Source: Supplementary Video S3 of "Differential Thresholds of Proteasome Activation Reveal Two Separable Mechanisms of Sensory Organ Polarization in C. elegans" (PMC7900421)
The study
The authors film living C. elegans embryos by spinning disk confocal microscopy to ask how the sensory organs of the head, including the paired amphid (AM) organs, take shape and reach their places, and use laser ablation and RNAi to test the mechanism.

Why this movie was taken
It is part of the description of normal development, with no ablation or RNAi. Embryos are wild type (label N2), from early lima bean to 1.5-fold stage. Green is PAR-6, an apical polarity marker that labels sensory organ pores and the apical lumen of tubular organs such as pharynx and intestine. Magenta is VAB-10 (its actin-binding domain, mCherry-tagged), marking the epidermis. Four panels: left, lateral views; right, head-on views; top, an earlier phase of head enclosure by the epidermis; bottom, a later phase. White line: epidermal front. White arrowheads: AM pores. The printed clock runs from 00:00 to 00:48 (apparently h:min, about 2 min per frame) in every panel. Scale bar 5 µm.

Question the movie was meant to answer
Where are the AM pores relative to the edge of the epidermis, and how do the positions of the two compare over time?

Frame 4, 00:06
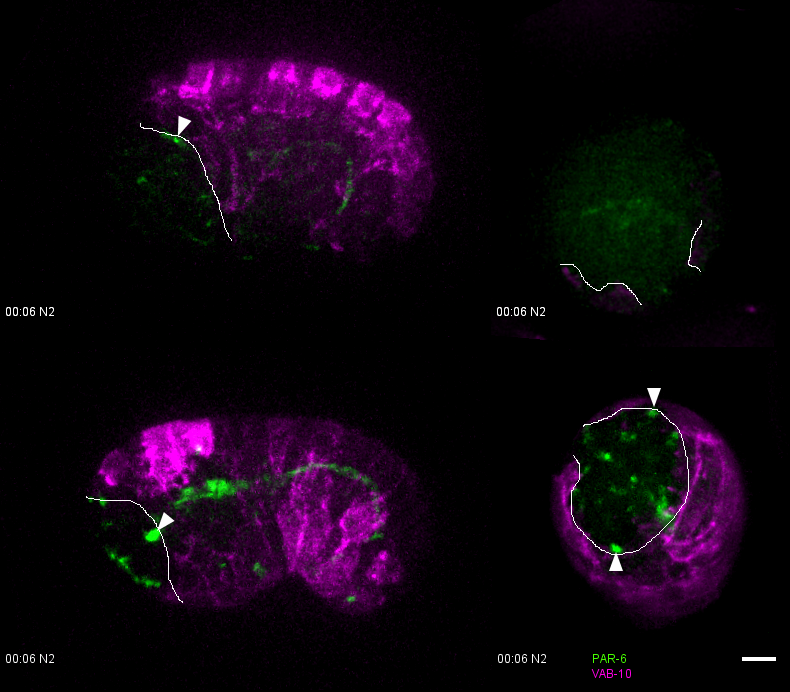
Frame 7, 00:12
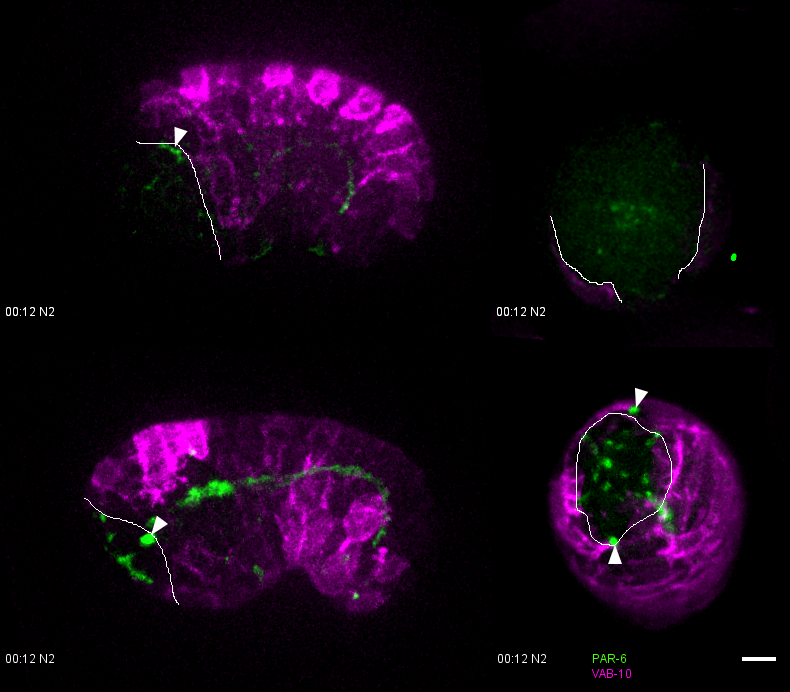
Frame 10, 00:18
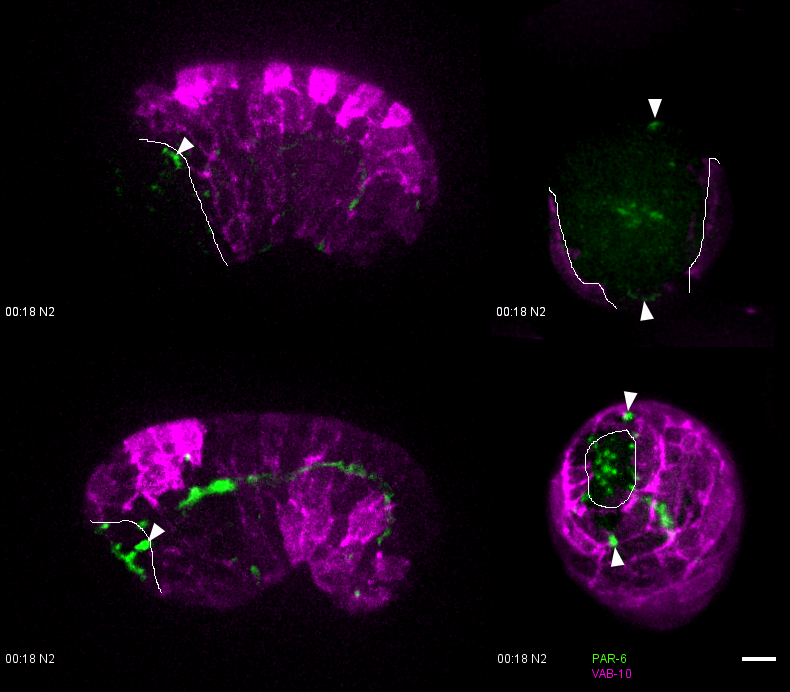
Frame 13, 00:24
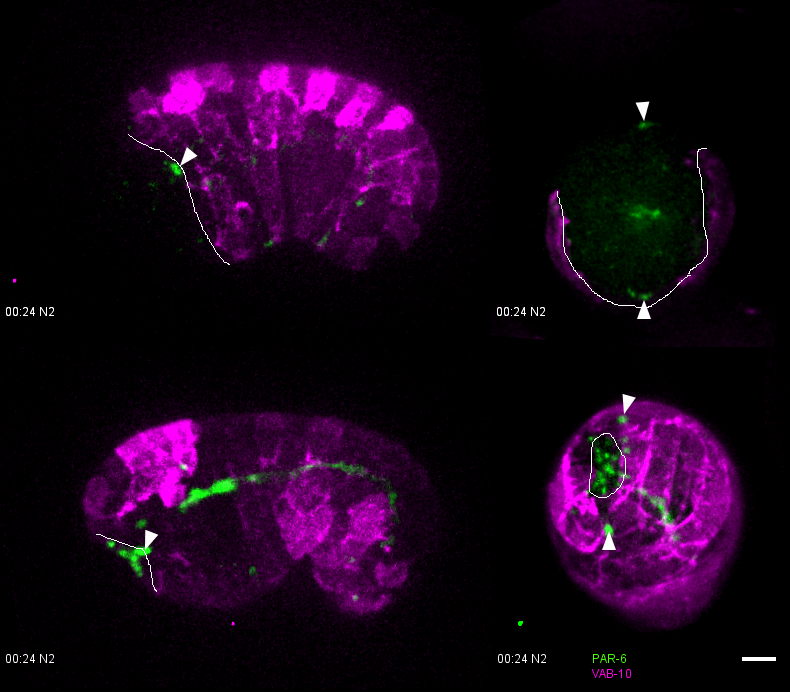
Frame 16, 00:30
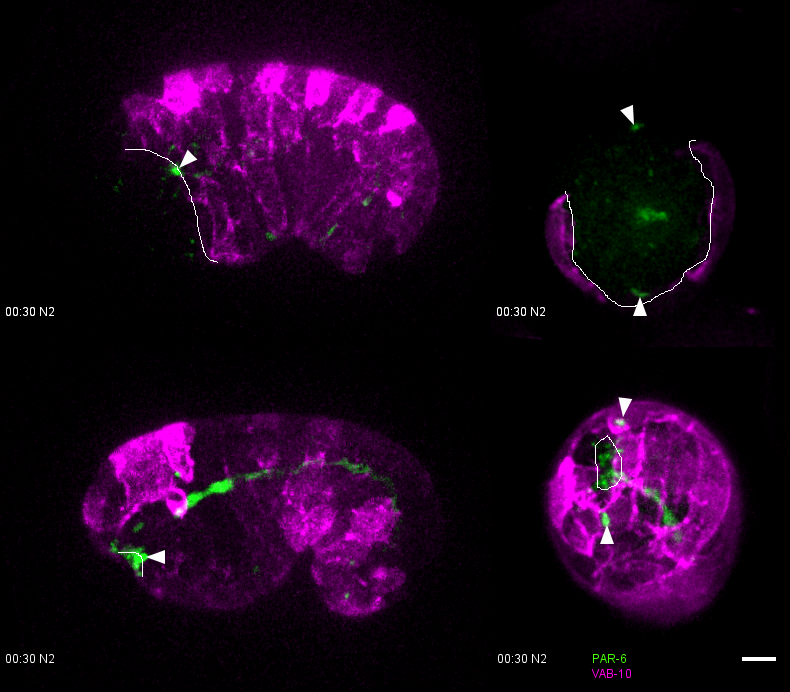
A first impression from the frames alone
Skin bridges ahead of the amphid pore and encloses a pocket that seals while the pore stays at its base. Seen: a faint VAB-10 band crosses about 5 µm ahead of the pore by 00:14. The traced edge jumps to that band by 00:16. The VAB-10-free pocket left behind narrows to a slit and fills by about 00:24. The pore barely moves during the jump, then advances with the sheet. Inference: the pore may pass from free-edge attachment to being built into the sheet by local sealing in front of it, not by letting go of the skin. This is the main departure from a pore that simply rides the edge. In other work amphid tips occupy an indentation of the leading hyp5 cell, and this may be that indentation closing.

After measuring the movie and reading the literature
Skin may close ahead of one amphid pore
At one sense-organ opening in one worm embryo, dim skin extensions appear to meet about 5 µm ahead of the opening and leave a small unlabelled gap that fills within about ten minutes; a second embryo did not show such a closed gap.

The amphid pore is thought to be towed forward by the skin edge as it closes over the embryo's head. The first reader saw skin bridge ahead of one pore and enclose a pocket. The tests that would prove this, depth re-slicing and a junction marker, cannot be run on projected movies, and a second embryo did not repeat it: 0 of 2 tips, against 1 of 2 pores here, the other being too foreshortened to judge.

What was seen is real in the pixels. A thin VAB-10 filament extends from the ventral side by 00:06-00:08, about 4.8 µm ahead of the lower pore. It broadens and meets dorsal skin by 00:14-00:18. Until 00:12 the dark area at the pore is continuous with the head opening. From 00:14 it is separated at the lowest threshold and shrinks from 9.3 to 0.6 µm² by 00:22. The barrier strengthens faster than neighbouring skin brightens. The pore shifts about 0.6 µm over 00:12-00:20, then 2.4 µm in 8 min.

Several measurements weaken the word 'seals'. At middle thresholds the gap closes only at 00:18 or later, and at the highest it stays open to 00:30; a faint slit persists past 00:24. Pocket PAR-6 haze exceeds adjacent skin from 00:14 but is well below that of the opening. The traced jump overstates the speed, because dim skin already lay inside the line. The lateral panel still draws the edge through the pore.

My preferred reading, about even odds, is two protrusions converging in front of a notch with the pore at its base. Overlap of layers in projection, or late marker filling of a dark cell, are serious rivals. In the second embryo a small cleft at one tip closes without an isolated pocket, judged by eye. Cell identity, joining, junctions and cause are untested.

The source paper pictures the event in Figure 2B: at 18' the edge lies ahead of the pore and the dark pocket is visible, but unremarked. Its text keeps the pore at the edge, and its model has it intercalating there. Fan et al. placed the tips in an indentation of hyp5. What may be new is only closure in front of that indentation, at one pore. I did not find it described; Low et al. 2019 was not checked.

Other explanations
1. Projection overlap (about 25%): the band is a lamella at another depth. For: end-on maximum projection; no visible band in the lateral panel, though that is dim and may be another embryo. Against: gap shrinkage and pore position stay aligned over frames 8-13. Untested: depth.
2. Late marker filling (about 20%): the pocket is a covered, VAB-10-poor cell that brightens. For: signal rises throughout (39 to 88 beside the pore); the second embryo has dark areas behind its traced edge; the pocket floor rises from 1 to 24 between frames 12 and 13. Against: the gap narrows from its sides up to frame 12, judged by eye, and the barrier outpaces general brightening.
3. Annotation only (about 5%): the jump is partly late recognition of dim skin, but the pocket is in raw pixels.
4. Pore detaching and lagging: not needed, but not excluded, as junctions are unmarked.

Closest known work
PMC6400498 (Fan et al. 2019; passages read) is nearest: DLG-1 and PAR-6 imaging shows tips in an indentation of the hyp5 leading edge, moving with it. It notes that adult tips lie between hyp2 and hyp3 and that this transition 'remains to be elucidated'. Same: pore in a notch. Left as new: skin possibly closing in front of that notch at one pore.
PMC7900421 (source; passages read): intercalation of the pore into the leading edge; no sealing step.
PMC12675366 (opened by keyword only, no match).
Low et al. 2019, the other towing paper, did not come up in the search and was not checked.

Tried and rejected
Trace drawing as the sole cause: rejected, the pocket is in raw pixels. General brightening as the sole cause of the barrier: disfavoured, the normalised barrier nearly triples, but late filling of the pocket itself is not excluded. Automated line-to-pore gap: unreliable in several frames because of the arrowhead. Upper pore as internal repeat: VAB-10 fills in ahead of it but no pocket is resolvable. Lateral panel: too dim to decide, and its trace goes against the claim. Membrane movie: six frames viewed, could not test the skin edge. The connectivity measurement was not run on the second embryo, which was judged by eye.

